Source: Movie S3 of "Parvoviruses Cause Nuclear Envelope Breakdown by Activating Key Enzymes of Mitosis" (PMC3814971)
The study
The authors examine how parvoviruses, small DNA viruses that replicate in the nucleus, interact with the nuclear envelope, using infected cells, permeabilized cells, frog oocytes and microinjected cultured cells.

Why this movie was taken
It tests calcium alone, without virus; companion movies show markers alone and markers with parvovirus H1. Calcium (final intracellular concentration 7 mM, stated to match that in the ER) was microinjected into the cytoplasm of a living human U2OS cell together with fluorescent markers of different sizes. Left panel, violet: Alexa647-labelled antibodies (150 kDa). Right panel, yellow: FITC-labelled dextran (40 kDa). Both panels show the same field. The markers report where molecules of these sizes are in the cell; neither reports calcium. Confocal time-lapse, corrected for bleaching. The printed clock runs from 0 to 490 sec over 50 frames, about 10 s apart (the general methods state 15 s). Scale bar 10 µm.

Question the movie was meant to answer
After calcium injection, does the distribution of the two markers between cytoplasm and nucleus change or not, and if so, when and how for each marker?

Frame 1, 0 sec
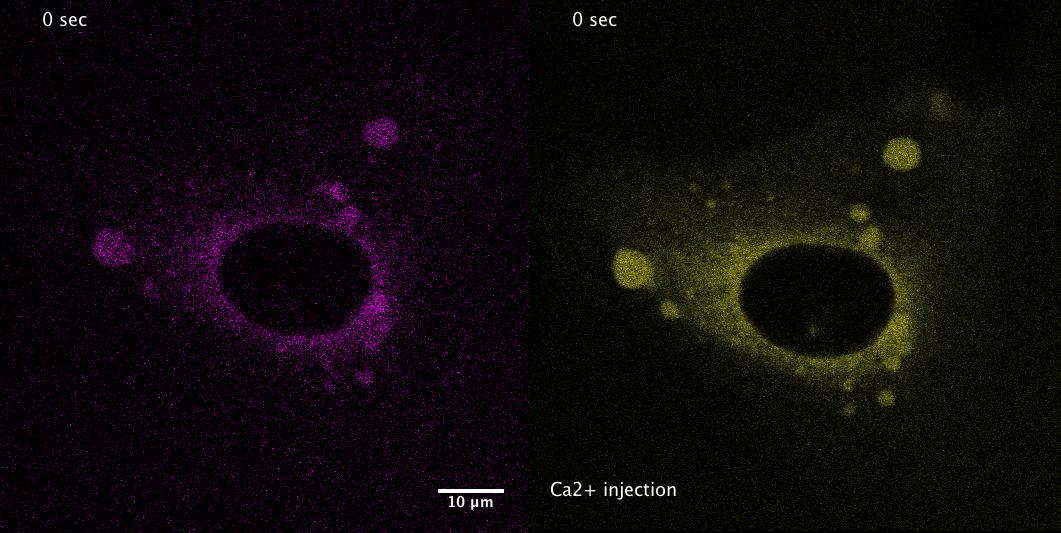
The nuclear envelope of this living U2OS cell still holds back both markers, so the cytoplasm and nucleus remain separate compartments. The envelope is two membranes continuous with the ER, supported by the lamina and pierced by nuclear pore complexes. From other work, the pores let small molecules diffuse through but increasingly slow them above roughly 30 to 60 kDa, while larger cargo needs transport receptors. The 40 kDa dextran, a bulky coil, therefore sits near the limit of passive passage; the 150 kDa antibody lies well beyond it and should enter only if the pores widen greatly or the membranes open. Calcium is normally scarce in cytosol and stored in the ER and perinuclear space, so injecting it at ER-like levels asks whether calcium alone, without virus, can breach this barrier.

Both markers fill the cytoplasm, strongest around the nucleus where the cell is probably thickest, and stop sharply at a smooth, oval nuclear border. A faint dextran spot within that outline could be cytoplasm in an envelope fold or overlying the nucleus, rather than leakage. Round bodies around the cell carry both markers; they are probably cytoplasm-filled blebs, perhaps a response to injection or calcium, though vesicles are possible.

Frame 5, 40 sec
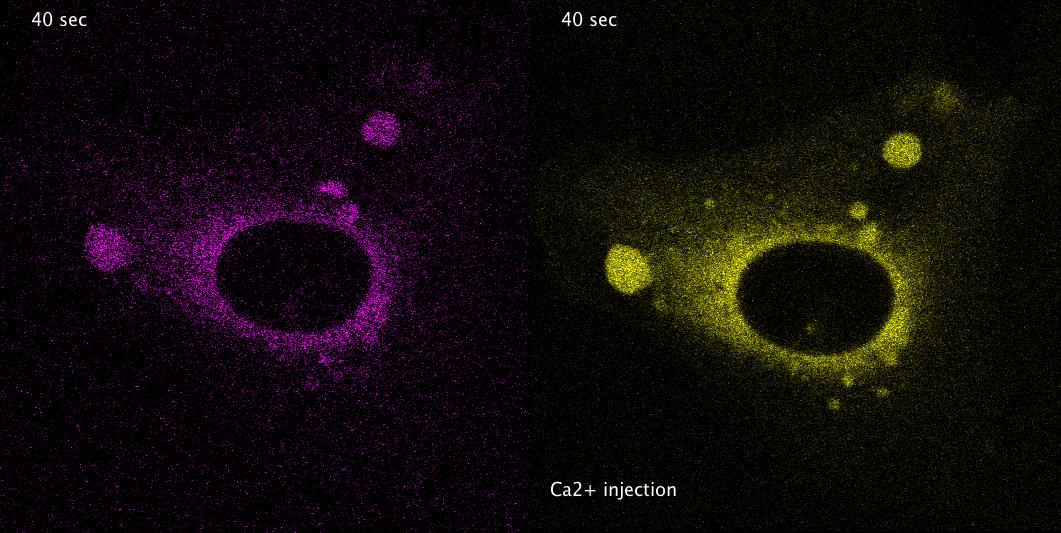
The nuclear envelope keeps excluding both markers through the first 40 s, so calcium has not yet produced an opening large enough for rapid entry of even the 40 kDa dextran. Calcium should cross the few micrometres to the envelope within seconds, so any effect on the barrier is probably slower than its arrival, perhaps because enzymes must act first; equally, calcium alone may not open it, or pumps and buffers may be lowering it. The nucleus keeps its size and smooth, sharp border, with no sign of collapse or a local tear.

Both markers brighten in the cytoplasm and in the large round bodies alike, which fits a focus shift or the bleaching correction better than movement of markers between compartments. Several smaller bodies fade or shrink, as retracting blebs would, though they may be leaving the focal plane. The faint dextran spot inside the nuclear outline persists without spreading, supporting a fold or overlying cytoplasm over a leak.

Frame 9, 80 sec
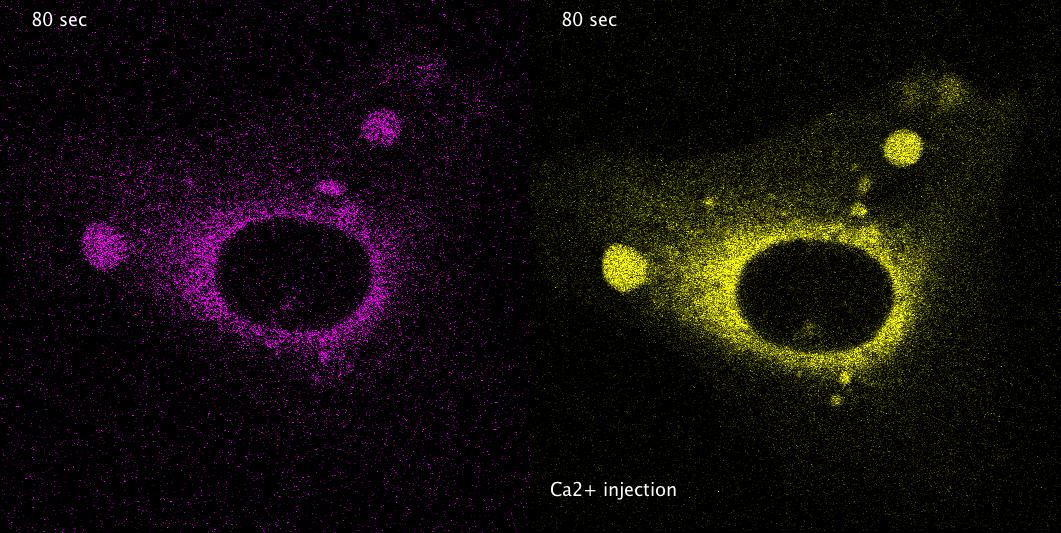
The nuclear envelope still holds back both markers 80 s after the start, so calcium has not yet measurably loosened the pores or opened the membranes, even for the 40 kDa dextran. The nucleus keeps its size and smooth border, and its interior stays dark while the cytoplasm around it brightens. That brightening is gradual and shared by the large round bodies, which keep their sizes (roughly 7 and 5 µm across), so it now looks more like the bleaching correction than a focus shift or marker movement.

The spot inside the nuclear outline holds antibody as well as dextran, at the same place since the start, and it brightens with the cytoplasm without spreading. A size-selective leak should favour dextran, and freely diffusing dextran should spread through the nucleus within seconds. Cytoplasm in an envelope fold or against the nuclear surface therefore remains the better explanation.

Small bodies keep remodelling: one appears beside another just above the nucleus while some below fade, so the cell probably remains active at its surface, though focus could contribute.

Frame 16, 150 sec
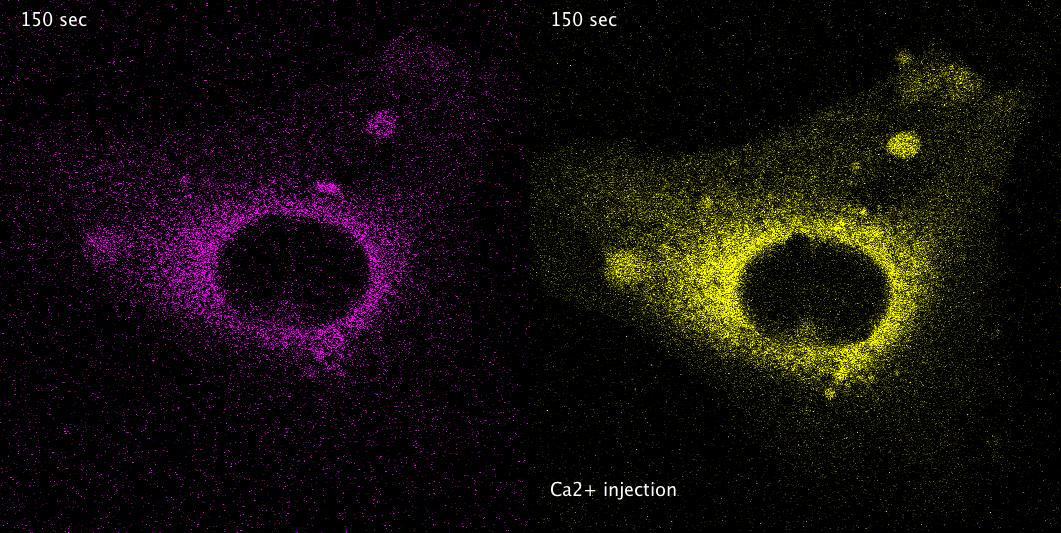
The nuclear envelope still excludes both markers from most of the nucleus at 150 s, so calcium has not opened it to bulk exchange, even for the 40 kDa dextran. Its border is less clean, however: the pale patch inside it now merges with the cytoplasm at the lower edge, in dextran clearly and in antibody faintly. That patch stays local, which fits a sloping or folded envelope overlapped by cytoplasm better than a leak. A small marker-free notch has also appeared at the upper border by about 120 s and persisted; it could be a nuclear bulge or an adjacent organelle that excludes dextran.

The round body beside the cell's tapered side fades in both markers and the upper one shrinks, while the thin spread cytoplasm and far-corner protrusions become clearer. The optical section has probably moved lower relative to the cell, through drift or cell flattening, though bleb retraction may contribute. Because the bodies and cytoplasm now diverge, bleaching correction alone no longer explains the brightening.

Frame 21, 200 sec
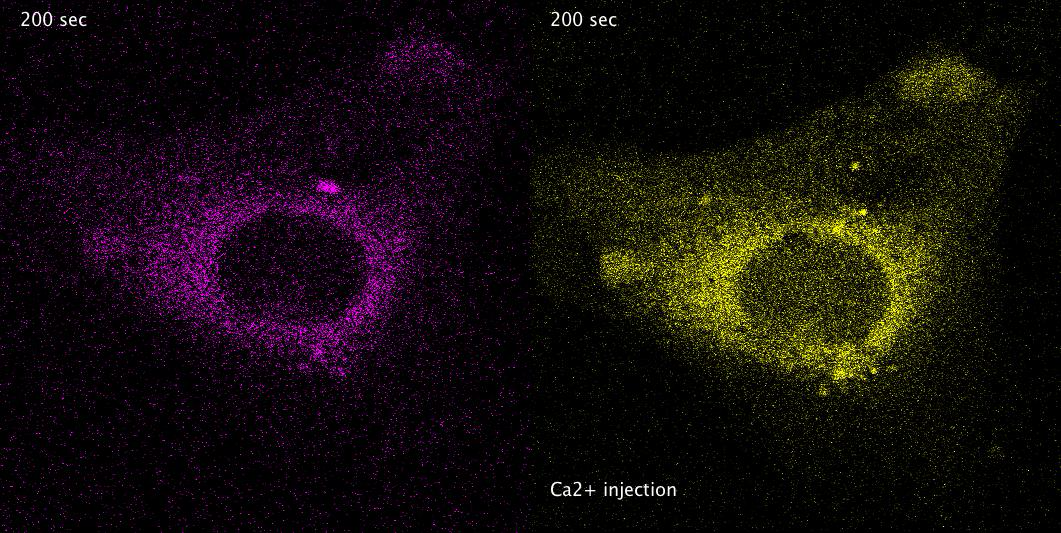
The nuclear barrier gives way during this interval, and both markers start to enter. The 40 kDa dextran steps up in the nucleus between 170 and 180 s and reaches about half the cytoplasmic level by 200 s, while the perinuclear cytoplasm dims, as expected if dextran is moving inward. The nucleus fills evenly and its outline keeps its shape. Diffusion would mix dextran across a nucleus within seconds, so even filling cannot distinguish many leaky pores from one small hole; the gradual rise does argue against wholesale envelope collapse.

The 150 kDa antibody begins rising at almost the same moment, detectable at 180 to 190 s, but more slowly, reaching only about a fifth of the cytoplasmic level by 200 s. One opening event that slows the larger molecule explains this better than a separate, later antibody leak. The long quiet phase suggests that calcium acts through slower steps, probably calcium-dependent enzymes modifying pores, lamina or membranes, although damage from the injection cannot be excluded.

The upper round body vanishes in both markers by about 180 s, through retraction or loss of focus. A focus shift alone would not readily fill the nuclear section so evenly with both markers.

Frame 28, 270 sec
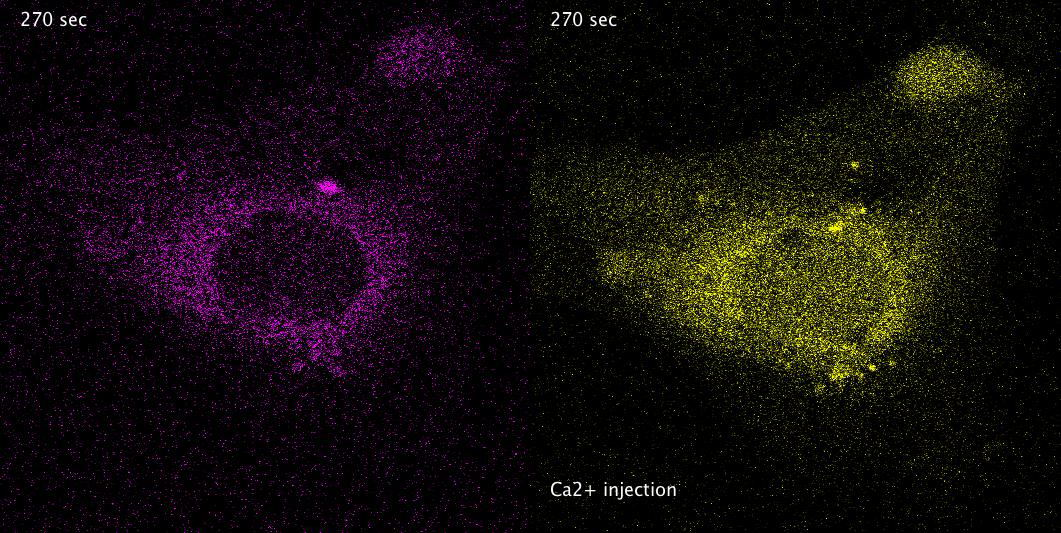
The nuclear envelope is now permeable to both markers, with a strong preference for the smaller one. The 40 kDa dextran nearly matches the surrounding cytoplasm by 270 s, leaving only a faint perinuclear rim. The 150 kDa antibody has kept entering too: it fills the nucleus evenly to about a third of the cytoplasmic level, so the nucleus still stands out but is no longer empty.

Dextran equilibrates with a time constant of roughly 75 s and antibody about four times more slowly. Crossing the envelope, not mixing inside the nucleus, is therefore the limiting step for both. Dextran is a bulky coil, so in free solution it probably diffuses only modestly faster than antibody; a wide tear should admit them at more similar rates. The selectivity favours nanometre-scale openings, probably pore complexes with a loosened barrier. Very small membrane gaps, or antibody held back by cytoplasmic binding, remain possible. The nucleus keeps its shape, arguing against collapse.

The notch at the upper border still excludes dextran although the nucleoplasm has filled, making an ordinary nuclear bulge less likely than an organelle or vesicle impermeable to it. At the far corner of the cell, a marker-filled body has broadened further, perhaps as a bleb.

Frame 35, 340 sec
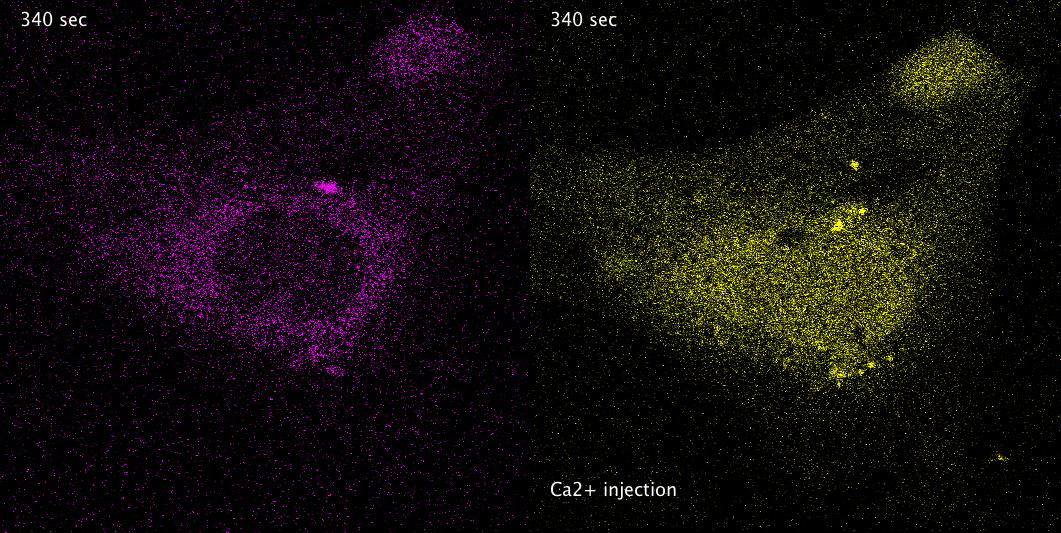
The 40 kDa dextran has come to near-equilibrium across the nuclear envelope. The faint perinuclear rim fades from about 290 s, and by 340 s the nucleus matches the cytoplasm just around it and is slightly brighter than the thinner cytoplasm farther out. Net flux should therefore be small, with dextran probably crossing both ways. The envelope has not dissolved, because the antibody still outlines an oval nucleus of unchanged size.

The 150 kDa antibody continues its slow entry, moving from about a third to nearly half of the cytoplasmic level. Its nuclear signal rises only a little while the cytoplasm dims, so the gradient is shrinking from both sides; the perinuclear rim weakens and the border blurs. The steady course, without a new step, fits the same opening still passing 150 kDa molecules with difficulty, rather than a second event. A large persistent tear remains unlikely.

The notch stays dark at dextran near-equilibrium, at roughly a third of the nuclear level, and it appears in antibody as well. That supports an organelle or vesicle closed to both markers.

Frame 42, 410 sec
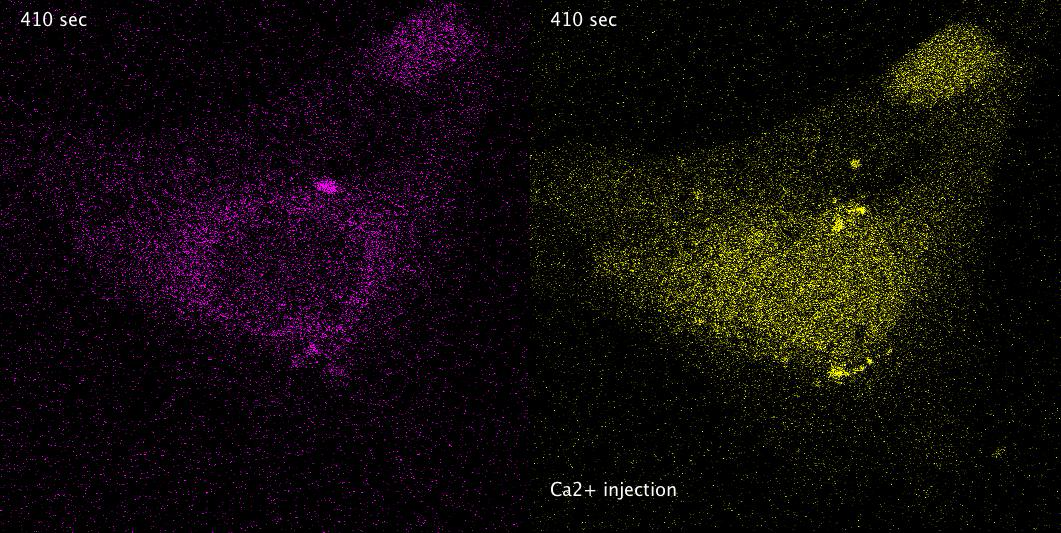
The 40 kDa dextran stays at its plateau in the nucleus while the 150 kDa antibody continues its slow entry. Nuclear dextran holds steady as the cytoplasm dims, so the nucleus becomes slightly brighter than its surroundings. That does not require active import: organelles take up part of the cytoplasmic volume, the cell may be thinning around the nucleus, and weak nuclear binding could also contribute. The barrier shows no resealing in antibody, and none is apparent in dextran, though dextran this close to equilibrium would reveal resealing poorly.

The antibody's nuclear level varies from frame to frame but rises from a little under half to about 55% of the cytoplasmic level by 410 s. Much of this change comes from the dimming cytoplasm, with a small gain inside, so out-of-focus light or cell thinning could contribute late on. Antibody still lags far behind dextran, which favours narrow openings, probably modified pores or tiny membrane gaps, over a large tear. The nucleus's unchanged size and oval outline argue against general collapse.

The notch at the upper nuclear border persists, still well below the nuclear dextran level. It has not filled, as expected of an organelle or vesicle with an intact membrane.

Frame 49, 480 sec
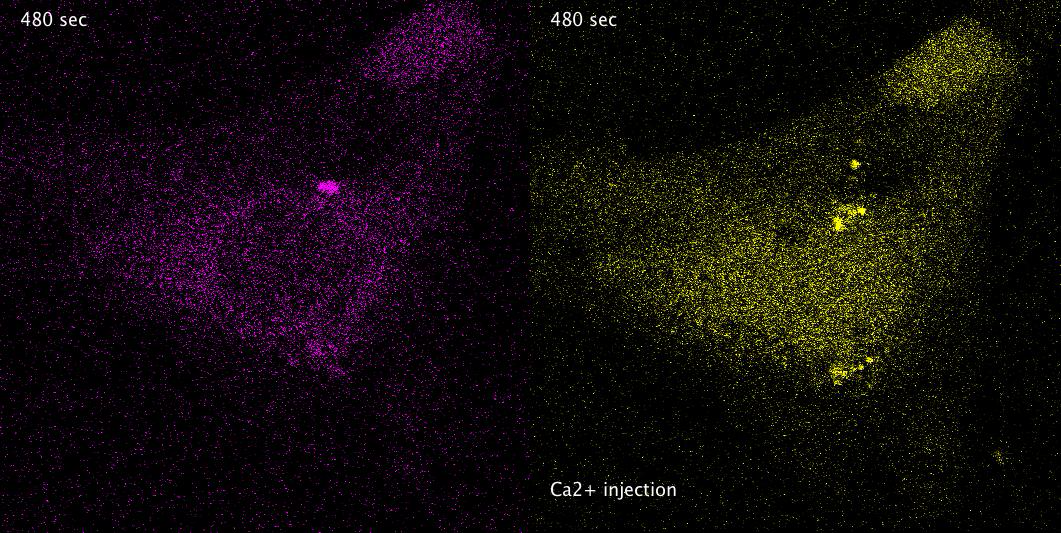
The nuclear envelope stays open: the 40 kDa dextran remains as abundant in the nucleus as around it, and slightly brighter there, while the 150 kDa antibody is still hindered but no longer excluded. Antibody contrast falls further, unevenly, and by 480 s the nucleus reaches roughly 70% of the cytoplasmic level, leaving a shallow oval depression. The nuclear signal itself gains only slightly as the cytoplasm dims, so continued entry is likely but its exact extent is uncertain, because thinning or out-of-focus cytoplasm would also flatten the contrast.

More than 300 s after entry began, the antibody shows no return of exclusion and the nucleus keeps its outline. A lasting, size-restrictive opening therefore fits better than a brief rupture or collapse. Loosened pores remain likely, but small membrane gaps would look similar, and this movie alone cannot separate calcium's effect from injection damage.

The dextran-poor notch is still present at 480 s, well over 300 s after appearing at the upper nuclear border. An organelle or vesicle impermeable to the markers remains the best explanation.

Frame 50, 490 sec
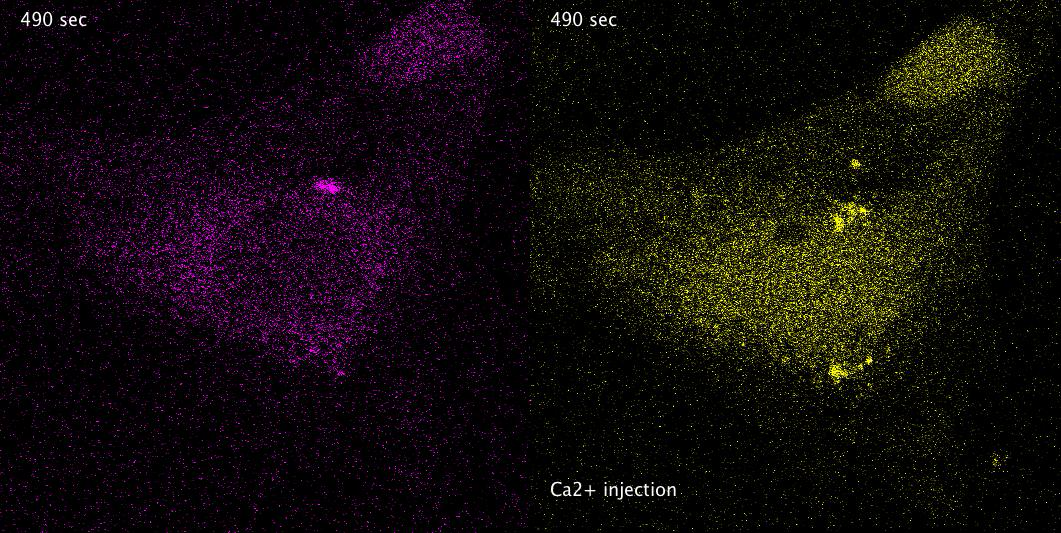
The nuclear barrier does not visibly change in these last 10 s. The 40 kDa dextran remains slightly brighter in the nucleus than around it, and the 150 kDa antibody still leaves a shallow, noisy oval depression, at roughly 70% of the cytoplasmic level. The dextran-poor notch at the upper nuclear border is also still there, as an impermeable organelle or vesicle would be.

The cell therefore ends with an envelope that has lost its barrier to dextran and slowed, but did not stop, antibody, with no sign of resealing. The order of events, about 170 s of exclusion, then entry of both markers from about 180 s with antibody about four times slower, fits one delayed, size-restrictive opening. In the companion movie with markers alone, the nucleus stays dark to both for 330 s, so injecting markers does not by itself open the envelope. Calcium probably acts through intermediate steps, such as calcium-dependent enzymes or altered pore complexes. One cell per condition leaves that link an inference, and the dim final antibody signal leaves its extent of entry uncertain.

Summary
The nuclear envelope separates cytoplasm from nucleoplasm. From other work, passive passage through its pores has no sharp cutoff, but about 40 to 60 kDa is often cited (PMC9437005). In this calcium-injected U2OS cell, the envelope held back both markers from 0 to about 170 s, leaving a dark, sharply bordered nucleus. Between 170 and 190 s both began to enter. The 40 kDa dextran filled the nucleus evenly with a time constant of roughly 75 s, nearly matched the cytoplasm by 270 s and ended slightly brighter in the nucleus. The 150 kDa antibody entered about four times more slowly, reaching about a fifth of the cytoplasmic level at 200 s, a third at 270 s, half at 340 to 370 s and roughly 70% at 490 s. Because diffusion inside a nucleus takes seconds, crossing the envelope was probably the limiting step. The nucleus kept its size and oval outline, so general collapse is unlikely. The delay suggests slower steps; in parvovirus work, released calcium is proposed to activate PKCα, cdk1/cdk2 and caspase 3, which act on lamin B (PMC9805091). This movie reports none of these.

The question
Yes, the distribution changes for both markers, starting together but at different rates. Dextran moves from cytoplasm into the nucleus from 170 to 180 s, approaches equilibrium by 270 to 300 s and shows no return to exclusion. Antibody starts rising at 180 to 190 s and enters slowly and incompletely to the end. The onset is clear for both; the late extent of antibody entry is less certain, because its signal is dim and part of the loss of contrast is cytoplasmic dimming. In the companion movie with markers alone, both stay out of the nucleus for 330 s, which makes a role for calcium more likely. In the one with virus, both enter from about 75 to 90 s and antibody keeps pace with dextran, so the opening there seems less size-selective. With one cell per condition, calcium as the cause, and pores rather than small membrane gaps as the route, remain inferences.

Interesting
1. A large marker-filled body grows at the cell's far corner, from faint patches of about 60 µm² at 80 s to a broad oval of about 150 µm² by 280 s and 180 µm² near the end, while the round bodies nearer the nucleus fade or vanish. It could be a calcium-driven bleb or cytoplasm redistributing. Growth is fairly certain, its cause is not; membrane and actin markers, z-stacks and myosin inhibition would test it.

2. Compact bright spots persist near the nucleus as the surrounding signal dims. Antibody and dextran spots overlap only partly; one dextran spot above the nucleus has no obvious antibody partner. Markers may be aggregating or entering vesicles. Confidence is moderate; endosome and lysosome markers, swapped dyes and buffer injection would help.

3. A small notch at the upper nuclear border appears by about 110 to 140 s, before the barrier fails, and stays dark in dextran, and less clearly in antibody, after the nucleus fills. It may be a vesicle or organelle with an intact membrane, perhaps swollen ER. Confidence in its identity is low; ER and lamin labels, then electron microscopy of the same cell, could identify it.

